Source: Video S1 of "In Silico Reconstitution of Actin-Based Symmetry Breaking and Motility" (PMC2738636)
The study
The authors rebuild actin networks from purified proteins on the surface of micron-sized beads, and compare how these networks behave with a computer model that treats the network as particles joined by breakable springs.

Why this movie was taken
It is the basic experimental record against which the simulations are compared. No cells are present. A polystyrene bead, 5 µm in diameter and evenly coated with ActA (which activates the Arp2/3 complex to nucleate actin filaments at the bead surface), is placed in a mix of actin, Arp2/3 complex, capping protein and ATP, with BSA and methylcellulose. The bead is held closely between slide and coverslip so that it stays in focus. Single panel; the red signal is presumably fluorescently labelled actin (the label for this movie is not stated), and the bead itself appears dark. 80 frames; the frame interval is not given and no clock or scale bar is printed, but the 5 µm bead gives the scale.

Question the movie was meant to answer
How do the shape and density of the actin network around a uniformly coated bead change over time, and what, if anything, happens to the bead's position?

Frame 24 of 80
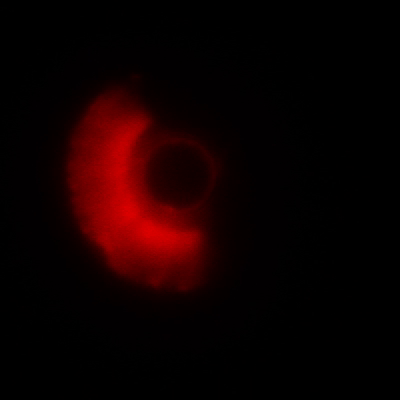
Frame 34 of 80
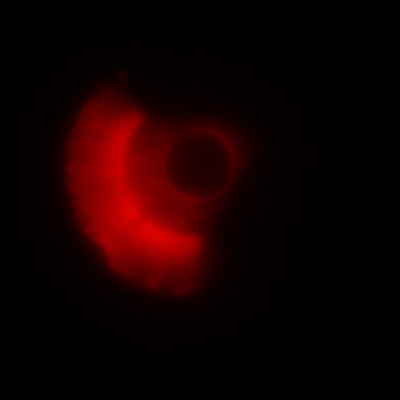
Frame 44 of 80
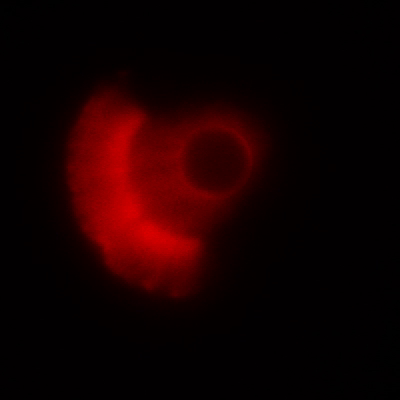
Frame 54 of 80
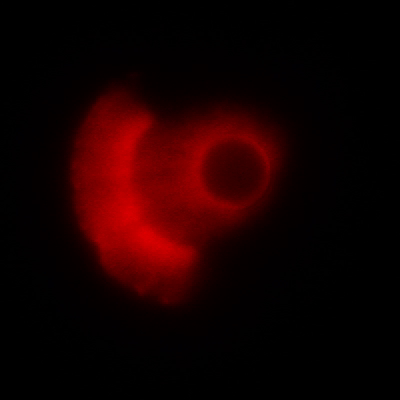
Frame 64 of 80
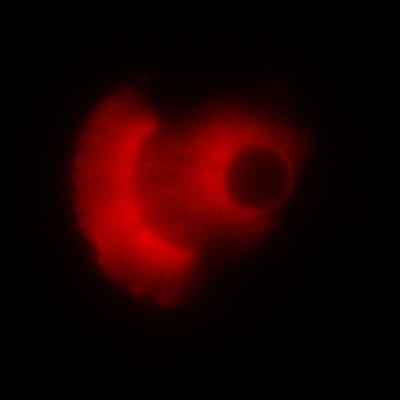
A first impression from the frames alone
New front network first appears as a focal peak at the leading pole. After the first break a faint wisp projects from the right to upper-right of the bead (about frames 23-32) before a broad haze surrounds the front. A pointed haze appears again directly ahead of the bead in about frames 74-80. The second front layer also has a pointed upper-right corner around frames 57-64. An evenly coated bead might be expected to start a uniform layer. I infer that front-built network is carried sideways and backward everywhere except at the leading pole, where it can accumulate. A local ActA or Arp2/3 hot spot is the main alternative. Such a peak could set where the next shell is thick and where it splits.

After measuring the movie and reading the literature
New actin front begins as a point
In one bead, after both of the times it tore out of its actin shell, fresh actin ahead of it first stood out as a small point near the middle of the tear; the one later tear that could be seen opened beside that point, through the thinnest part of the front.

The tests that would settle the cause, flow of front actin and rotation of the bead, cannot be run on this movie, and the one other bead filmed through a break does not show the effect. What follows is one bead with two events.

When this ActA-coated bead tears out of its shell, the bare side grows new actin. The first reader saw this begin as a point. The pixels agree, after 2 of 2 openings. After the first (frame 14) there is no focal haze at frames 18-20; at frames 22-24 a 6-9 grey-level excess appears just outside the rim at about +17 degrees, and its edge reaches r = 60 px by frame 29. Noise is 0.6-0.7 grey levels. After the second (about frames 61-64) an excess appears at the rim at frames 68-70 and passes 60 px by frame 80, at about -15 degrees. It lengthens outward from the bead, so it is new growth and not a torn strand; torn strands are visible elsewhere.

Each peak forms within about eight degrees of the direction of travel. The second rises close to where the front had been thinnest, and +30 degrees, where the first had been, is by then a trough. That counts against a fixed hot spot unless the bead turned by 35-50 degrees, which cannot be checked.

Two parts of the reader's account fail. The first peak leaves the leading pole, moving from about +24 to +36 degrees as travel turns downward, and becomes the pointed corner of frames 57-64. And the one later break opens at about -25 degrees, 55-60 degrees from the peak, through the thin part.

I favour a geometric account (about 45%): network beside the midline is drawn round the bead, network on it lingers. Several results go against it. The first peak matches the initial midpoint of the opening, the second matches the later midpoint, and then moves while the midpoint stays put. In the second cycle the rim is brightest under the peak, which would also fit faster local assembly. A crack-line seed or edge-on sheet, and a hot spot, each remain at about 20%.

Elsewhere it is absent: S5 has no lasting central peak, though its label is sparse; S13 is lowest at the front but has no fresh break; the simulation has only a weak, brief bump; 0 of 4 constrained beads in Fig S5 are pointed.

The paper describes the front as a thin weak area and does not mention a point in the passages read, although Fig 1C and 1D show it. The nearest other paper opened reports secondary shells after detachment, with no focal start. What is new is modest: a measured, repeated feature of one bead.

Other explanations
1. Fixed ActA or Arp2/3 hot spot, about 20%. For: focal at the rim, clearly so in cycle 2; one bead; absent in other beads. Against: the second peak rises close to where the front had been thinnest (band minimum -42 to -18 deg at f41-59), and +30 deg, where the old peak was, is a trough at f73-79 (16-23 grey, below 60 deg). Needs an unseen rotation of about 35-50 deg; not testable here.
2. Crack-line seed (filaments or bundles left on the rip) or a sheet of growth along the linear crack seen edge-on, about 20%. For: near the gap midline; the paper says the crack is linear. Against: no excess at f18-20; about 7-10 deg off the initial midline in cycle 2. Needs z-stacks.
3. Chance unevenness of early network, about 10%; n = 2 events cannot exclude it.
4. Torn strand of the old shell, about 3%: contradicted by growth outward from the rim; visible torn strands stay at the upper horns.
5. Halo, scaling or compression, about 2%.

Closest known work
Nearest: PMC2738636 (source, opened in passages). Same: this bead, repeated breaking, linear front rip, sweeping of network round the bead. Different: front is treated as an even thin weak area. PMC3281059 (opened, passages): a secondary shell often forms on WCA beads after the first detaches; no focal start in the passages read. PMC3486854 (opened, passages): model beads pulse when trapped in gel; no front peak in the passages read. PMC532387 and PMC2699634 appeared in searches only. Left as new: only that front regrowth started as a point after 2 of 2 openings of one bead. Classic pulsatile-bead and stress-release papers did not come up in searches and were not read, so novelty is limited to what was searchable.

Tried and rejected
Bead tracking and rim-gradient circle fit were visibly off-centre; a check fit, smoothed, was used. Template match of S5 to S1 printed nothing; side by side the events are out of step, so treated as different beads. Rejected by measurement: peak stays on the travel axis throughout; shell splits at the peak; torn strand. Withdrawn from my first draft: 'the rim is less focal than the haze' as an argument against a hot spot, because it holds against one flank only in cycle 1 and fails in cycle 2.

